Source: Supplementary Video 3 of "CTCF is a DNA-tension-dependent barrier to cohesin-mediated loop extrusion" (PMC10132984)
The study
The authors image single molecules in vitro, on DNA in flow cells, to test how the DNA-binding protein CTCF affects cohesin, which extrudes DNA into loops. No cells are filmed. CTCF and cohesin were purified from human HeLa cells; recombinant NIPBL-MAU2 and ATP were added.

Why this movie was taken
It follows one DNA molecule, tethered at both ends, with a DNA loop and a bound CTCF. The DNA constructs are 31.8 kb with one CTCF site about 9.7 kb from one end. Red: DNA (Sytox Orange); a loop is a bright spot that brightens as it grows. Cyan: CTCF (JF646). Left: side and top cartoons, not exactly to scale (arrowhead tip = CTCF N terminus; dot diameter = loop size). Middle: the raw images. Right: kymographs of DNA, CTCF and merge, above plots of loop size (red), loop-CTCF distance (white) and positions. Captions at the top are the authors' interpretation. Imaging interval 0.4 s, 37 °C; printed clock 0.0 to 199.6 s. Vertical scale bar probably 2 µm.

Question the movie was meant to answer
How do the loop's size and its position relative to CTCF change over time?

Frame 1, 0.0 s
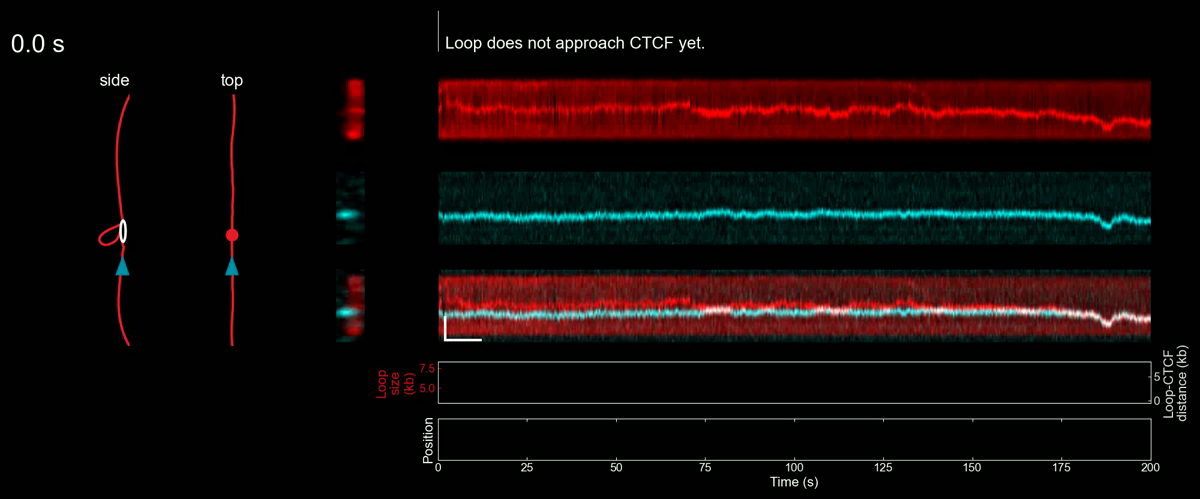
Cohesin is holding a loop in a single DNA molecule whose two ends are anchored to the flow-cell surface, with one CTCF bound nearby. Cohesin is an ATPase that, with NIPBL-MAU2, reels DNA into loops. In cells, many loops end at CTCF sites, usually where CTCF's N terminus faces the incoming cohesin; other work shows that this N-terminal region can bind cohesin directly. Here both ends are fixed, so any DNA added to the loop comes out of the slack and raises tension in the rest, and tension is known to stall cohesin easily. The experiment asks whether CTCF merely blocks the loop or also changes its growth, shrinkage or direction.

At time zero a loop already exists: Sytox Orange is concentrated in a spot along the tether, while CTCF forms a separate spot slightly to one side, in a position compatible with its site about a third of the way along. The authors' cartoon places the loop on CTCF's N-terminal side, and their caption says it is not yet approaching. Cohesin is unlabelled, so its presence at the loop base is inferred. The size and distance plots are still empty, so whether the loop is now growing, paused or slipping cannot yet be judged.

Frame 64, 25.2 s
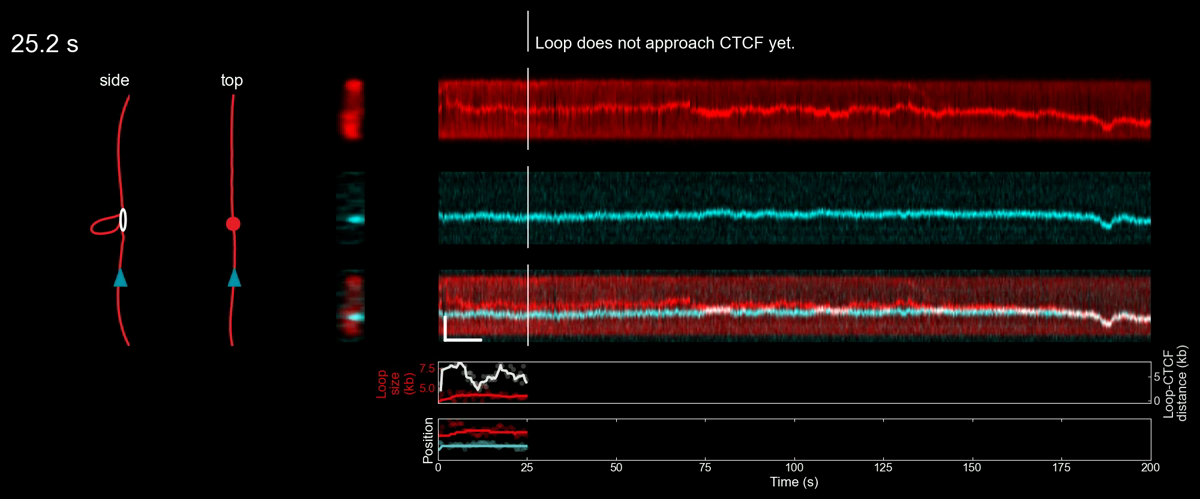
Cohesin adds only a little DNA to the loop, then holds it almost constant without reaching CTCF. Loop size creeps from roughly 3.5 to 4.2 kb in the first 6 s or so, then stays flat. That gain is small against the scatter, and the loop spot is lost for about a second near the start as the slack DNA bows sideways. Its rate, about 0.1 kb/s, is far below the 0.5-1 kb/s reported for human cohesin (cited in PMC10132971). Tension in the doubly anchored molecule may have brought cohesin close to stalling. However, the DNA still bows visibly, so a pause in the ATPase cycle, or a motor that works only intermittently, is at least as plausible.

CTCF stays bound and nearly stationary, while its separation from the loop swings between about 2 and 8 kb and ends near 4 kb, with no lasting trend. Because these swings continue while loop size is flat, they are not matched by DNA entering the loop. Thermal motion of the tether and uncertainty in locating the faint loop probably explain much of them, although the loop base sliding along the DNA is not excluded. A barrier at CTCF cannot yet be inferred: this plateau arises before any sustained contact.

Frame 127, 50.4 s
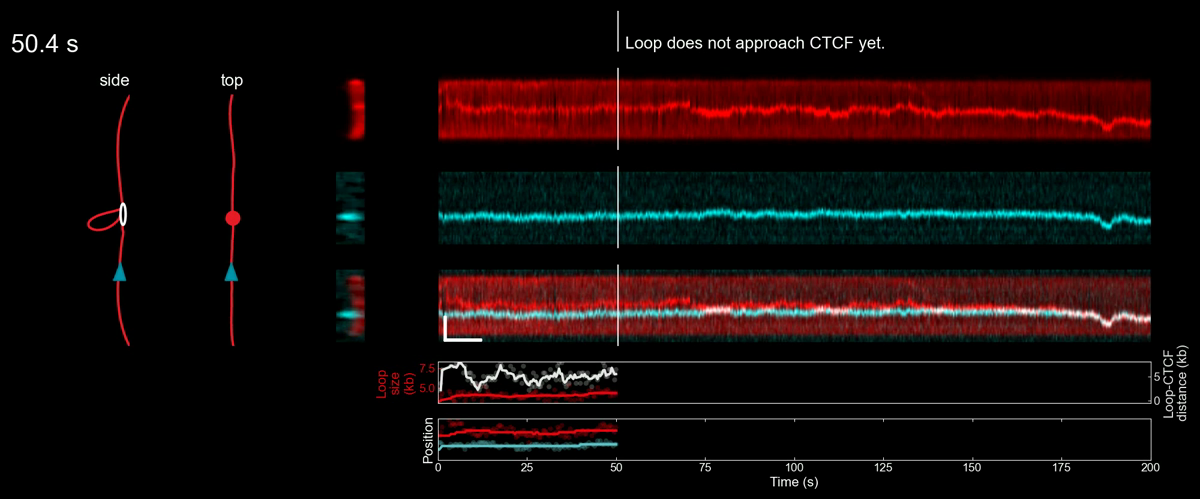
Cohesin keeps the loop nearly static and still apart from CTCF. Loop size stays near 4 kb until about 40 s, then edges up by a few tenths of a kilobase. That is close to the measurement scatter, so it is at most very slow extrusion, by a motor that is either held back by tension or pausing.

CTCF remains bound, and its separation from the loop fluctuates less widely than before, mostly around 4-6 kb, then widens to 6-7 kb in the last 5 s. This weakens the idea of a loop base sliding steadily toward CTCF. Late in the interval, the loop and CTCF both shift slightly toward the anchor on the far side of the loop, the loop a little more than CTCF. If real, this would fit cohesin taking in a little DNA from that far side, which would draw both along without bringing them together; thermal motion of the tether could look the same. So far, CTCF's presence on the same molecule has not visibly changed how the loop behaves.

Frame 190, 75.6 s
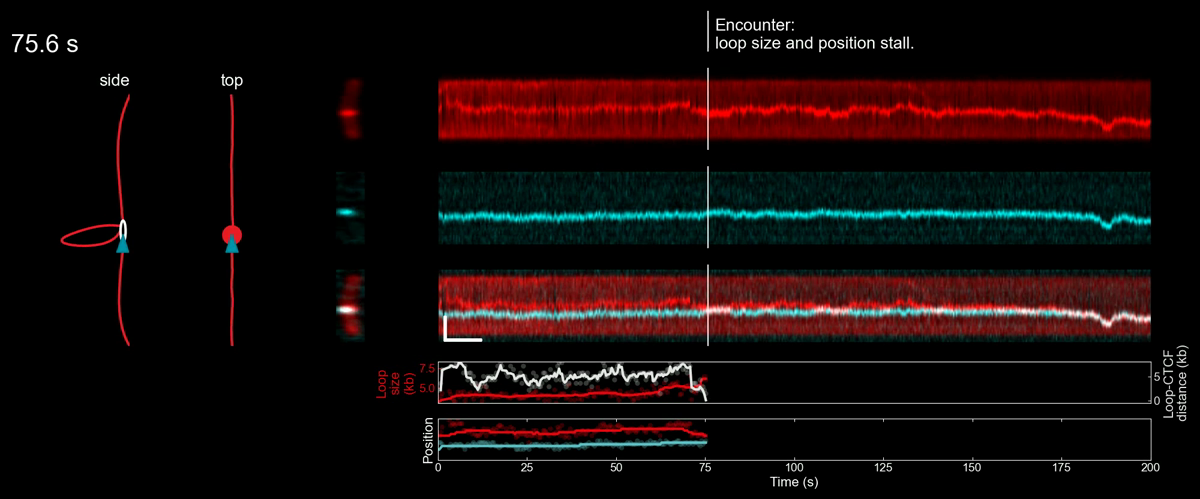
Cohesin resumes extrusion, first from the side away from CTCF, then gives up DNA on that side and reels the loop up to CTCF. From about 60 to 68 s the loop grows by roughly 1 kb, to just over 5 kb, and moves toward the far anchor. DNA brightness shows the far side losing about 2 kb while the CTCF side lengthens slightly, supporting the earlier suspicion of uptake from the far side.

The reversal then comes in two steps. Near 71 s the loop jumps about 4-5 kb toward CTCF within a single 0.4 s interval, without growing, while the far side regains 2-3 kb. That is about ten times faster than cohesin is reported to extrude (0.5-1 kb/s; PMC10132971), so it is probably a passive slip or slide of the loop base. From about 72 to 76 s the loop grows by roughly 2 kb and the gap closes. The DNA now comes from the CTCF side while the far side hardly changes, at a rate of about 0.4-0.8 kb/s, as expected for a working motor that has switched sides.

Because this brisk growth enlarges the loop well beyond 4 kb, tension alone probably did not stall the earlier plateau. The switch began before visible contact, so CTCF need not have triggered it. Overlap shows proximity within optical resolution, not binding, and it is too early to show a stall.

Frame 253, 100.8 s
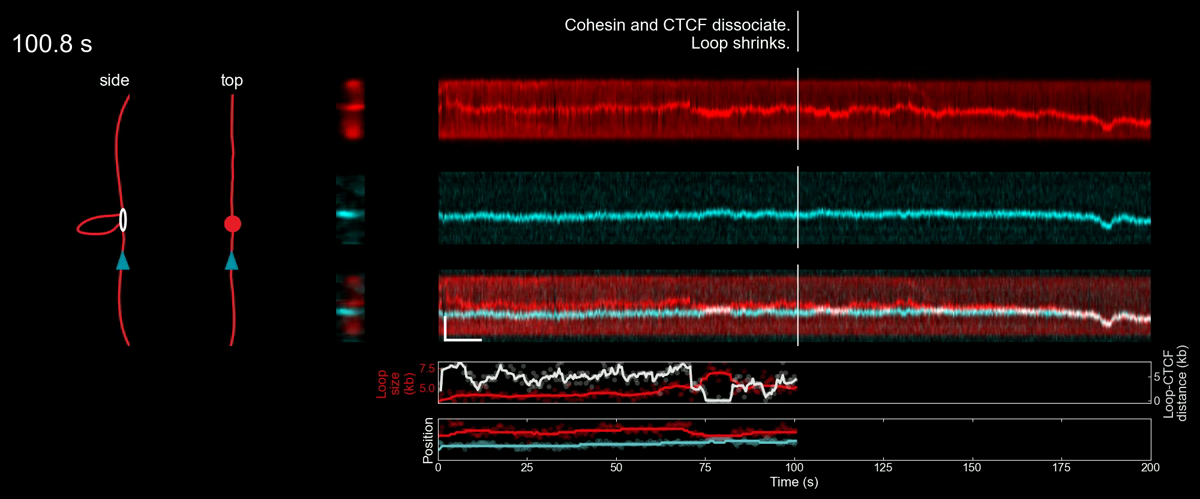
Cohesin stalls beside CTCF for about 7 s, then loses its hold there and lets the loop shrink. After contact the loop rises slightly to about 7 kb and levels off, while its separation from CTCF stays near zero and the pair barely moves. CTCF may be blocking or holding cohesin, but the larger loop also tightens the tether, so tension could contribute to this stall.

At about 82-83 s the loop separates from CTCF within about a second, by 3-4 kb, and falls to roughly 5 kb within a few seconds. CTCF remains on its DNA, so the "dissociation" is between the two proteins. The DNA on the CTCF side lengthens by about 2 kb while the far side does not, so DNA slipped back out on the CTCF side, probably pulled by tension. Any bond holding cohesin there was therefore short-lived.

Cohesin does not let go completely, because a loop of about 5 kb persists, and it soon tries again. From about 90 to 94 s the loop comes to within 1-2 kb of CTCF and brightens by roughly 1 kb at the expense of the CTCF-side DNA, then gives that DNA back. The smoothed size trace hardly shows this, but it looks like a brief renewed extrusion that fails before clear contact.

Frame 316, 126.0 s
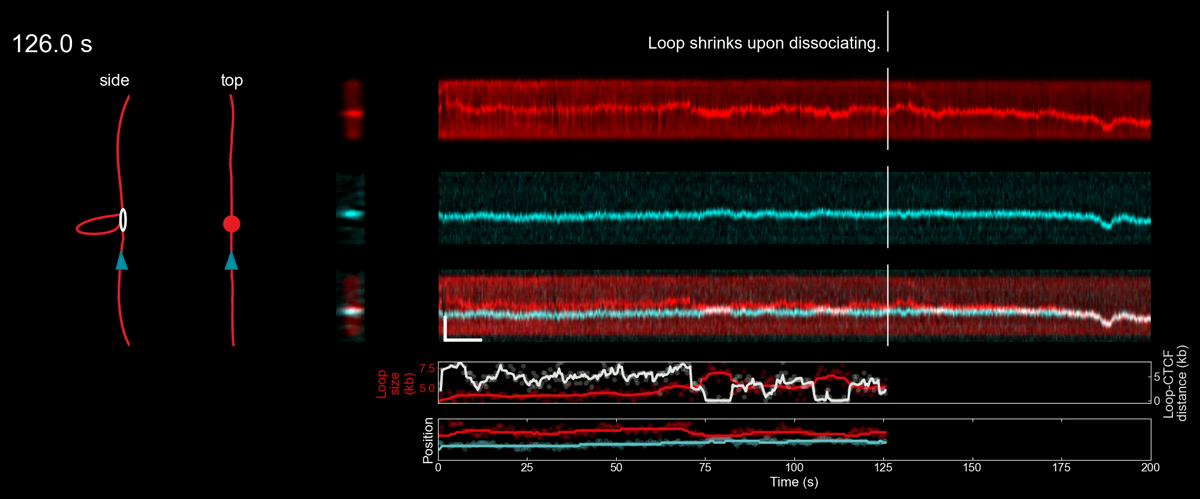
Cohesin makes a second full approach to CTCF, stays there for about 10 s, then slips back again. Near 105-106 s their separation falls from about 4 kb to near zero while the loop grows from roughly 5 kb to a little over 6 kb and levels off. CTCF barely moves, and a brief gap of 1-2 kb during contact is probably localisation error or a momentary slip.

At about 115-116 s the two separate by around 4 kb and the loop shrinks to about 5 kb over a few seconds, with the DNA reappearing on the CTCF side as before. Because part of the loop survived the first release, the same cohesin has probably re-extruded DNA toward CTCF.

Growth stops at CTCF again, but at nearly the same loop size as before. Contact with CTCF and a given tension therefore coincide, and repetition alone does not tell which one stops cohesin. The return to about 5 kb after each release suggests that tension pulls DNA out once contact is lost, perhaps because CTCF had been holding cohesin in place. The late dip to about 2 kb, near 124-126 s, comes with a brief brightening of the loop by about 1 kb, so cohesin may be starting again, but it falls short of contact.

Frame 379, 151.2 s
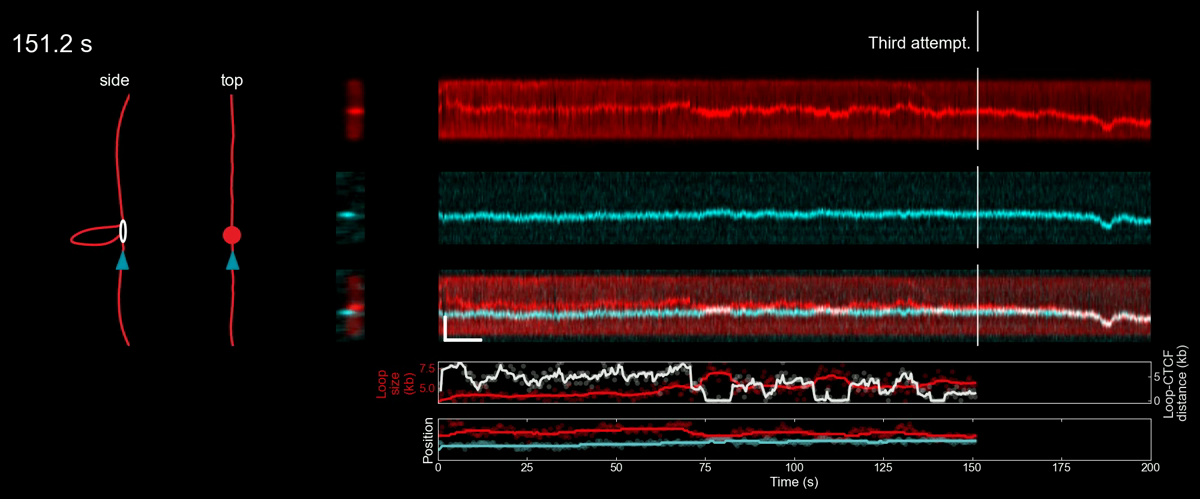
Cohesin makes a third contact with CTCF, but it is briefer than the first two. It first slips back: from about 127 to 133 s the separation widens to 5-6 kb and DNA reappears on the CTCF side. The far side does not shorten, so this is loss of DNA toward CTCF rather than uptake from the far side.

At about 134-135 s cohesin reverses. The gap falls to roughly 2 kb, then to near zero for only 3-4 s around 140 s, as the loop grows to about 6 kb. As before, the gap closes by more than the loop gains.

Meanwhile a second, fainter concentration of DNA, about a kilobase or less, appears near the far anchor at 127 s. From about 133 to 138 s it runs along the tether toward the main loop and is no longer separate once it gets close. It is probably a small second loop, perhaps carried by another cohesin, which may have merged with the first; a compact DNA tangle is also possible.

The separation then settles at 1.5-2 kb and the loop declines only slightly, without the collapse seen after earlier releases. Cohesin may be stalled just short of CTCF, or still touching it within localisation error, or the loop may have kept DNA gained from the second spot. CTCF remains bound and nearly still, so its presence beside cohesin evidently does not guarantee lasting capture.

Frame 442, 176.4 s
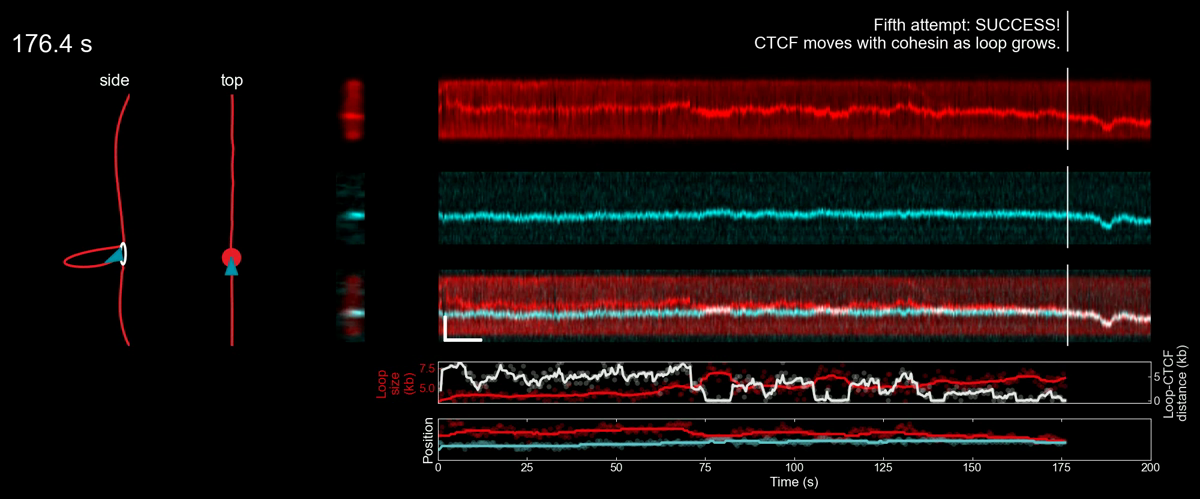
Cohesin makes two more approaches to CTCF, and the last has only just closed. The separation narrows in steps from about 2 kb, reaching near zero around 162 s and staying there for some 6 s, while the loop grows slowly from just under 6 to 6.5 kb. Growth this slow fits a motor working near its stall tension, or one working in short bursts. The two then part by about 2 kb by 172 s and the loop loses about 0.6 kb, perhaps more, with DNA again returning to the CTCF side. This slip is milder than the first two releases, which cost 1.5-2 kb, but it is of the same kind.

By 176.4 s they coincide again and the loop is growing. CTCF, nearly fixed until now, drifts slightly with the loop toward its nearer anchor. That direction means the DNA between CTCF and that anchor is shortening, so cohesin may be drawing in DNA from beyond CTCF, perhaps carrying CTCF into the loop as the authors' cartoon suggests. The authors call this success, but contact is too recent, and the shift too small, to show lasting capture; tether motion remains possible.

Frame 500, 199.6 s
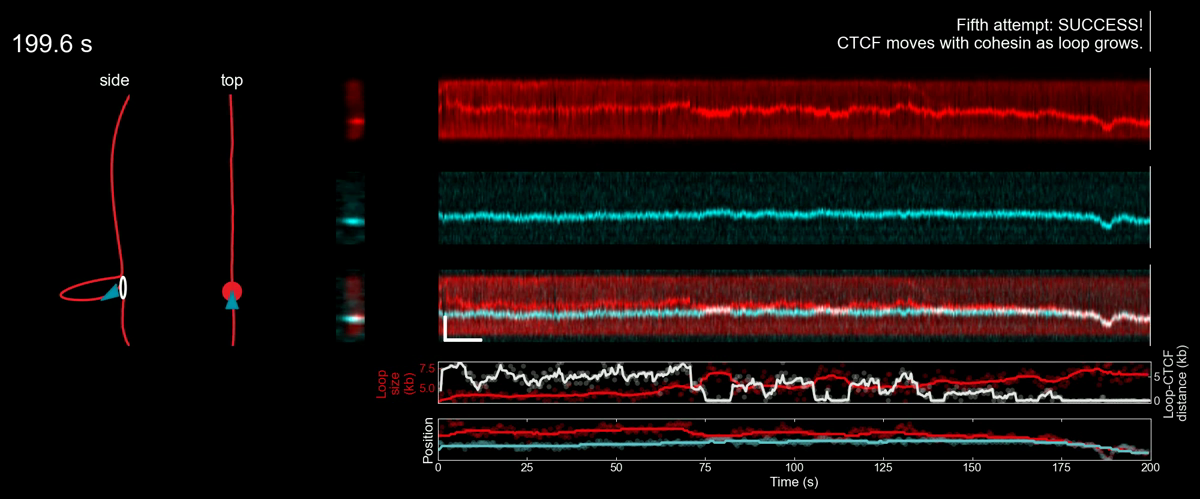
Cohesin now stays with CTCF and they travel together, unlike in earlier encounters, when CTCF barely moved. Their separation remains near zero for over 20 s, far beyond the earlier 7-10 s contacts. Meanwhile both shift toward CTCF's nearer anchor while the anchors themselves stay put, and the DNA on that side of the loop shortens by 2-3 kb. This is slow, lasting transfer of DNA rather than drift of the molecule. CTCF is probably bound to cohesin and carried with the loop as DNA beyond it is reeled in. CTCF pushed off its site and along the DNA would look similar.

The loop first grows from about 6.5 to nearly 7.5 kb by 185 s, then settles near 7 kb while the shift continues. The far side lengthens by about 2 kb over the same period, so cohesin is taking in DNA from the near side while losing a similar amount on the far side, with tension probably limiting net growth.

A brief excursion around 186-188 s takes both about half a micrometre further toward the near anchor and back within about 4 s. That is too fast in both directions for extrusion, so it is probably tether motion or passive slipping; CTCF and the loop stay together through it.

Contact with CTCF thus had variable outcomes: stalling, release with shrinkage, and finally co-movement. The recording ends before showing how long this last state persists.

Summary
Cohesin, an ATP-driven motor, reels DNA into a loop on a molecule tethered at both ends, so growth should raise tension. Unlabelled cohesin is inferred from the loop. Until about 60 s, cohesin held a nearly static loop of about 4 kb several kilobases from CTCF. It then enlarged the loop from the far side. Near 71 s the loop jumped 4-5 kb toward CTCF within 0.4 s without growing, then took in DNA from the CTCF side at about 0.4-0.8 kb/s and met CTCF by 75.6 s. The loop levelled off at about 7 kb, but at 82-83 s they separated and it shrank to about 5 kb. A second contact (105-115 s) ended similarly, and briefer approaches near 92 and 125 s fell short. The third contact, near 140 s, lasted only 3-4 s; just before it a faint second DNA spot ran from the far anchor toward the loop. The fourth (about 162-168 s) ended in a milder slip. From about 175 s, cohesin and CTCF stayed together and moved toward CTCF's nearer anchor, while the loop peaked near 7.5 kb and settled around 7 kb. CTCF remained bound throughout, so cohesin lost contact repeatedly without CTCF leaving the DNA.

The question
The loop roughly doubled, from about 3.5 to 7 kb, but in bursts, plateaus and reversals. Its distance from CTCF fluctuated around 4-6 kb, closed abruptly, reopened after four contacts, and stayed near zero after the fifth. The movie answers this clearly for one molecule: 50.4 s shows the distant plateau, 100.8 s the first contact and release, 151.2 s the weaker third encounter, and 199.6 s the shared movement. It only partly shows what CTCF does. Stalling at contact fits a CTCF barrier or grip, but the first two stalls came at nearly the same loop size, so tension could contribute, and overlap is not proof of binding. One molecule without a CTCF-free control cannot separate these. Tension alone does not explain the early plateau, because cohesin later extruded briskly to a larger loop.

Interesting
Cohesin changed direction near 71 s, before visible contact. The jump is too fast for extrusion (0.5-1 kb/s in other work; PMC10132971), and the far side regained DNA, so cohesin probably slipped there before reeling from the CTCF side, perhaps after NIPBL exchange. I am fairly confident of the jump and the later switch in DNA source, not of their cause. Labelled NIPBL and faster imaging of the DNA on each side of the loop would test it.

The loop fell to about 5 kb after the first two releases but shrank less after the later ones. CTCF contact may hold DNA in against tension, with differing grip. Alternatively, the second DNA spot seen at 127-138 s was a small second loop that merged with the first and left it larger. Both are tentative. Labelled cohesin would count the complexes, and CTCF lacking its cohesin-binding N-terminal residues would test the grip.

After 175 s, CTCF travelled with the loop, even through the shared excursion near 186-188 s, while DNA beyond it shortened by 2-3 kb and the far side gained about as much. CTCF may be carried with its site in or at the loop, or pushed along DNA. Shared movement is clear; the mechanism is not. A fixed mark beside the CTCF site, such as labelled dCas9 if it does not itself obstruct cohesin, would distinguish them.

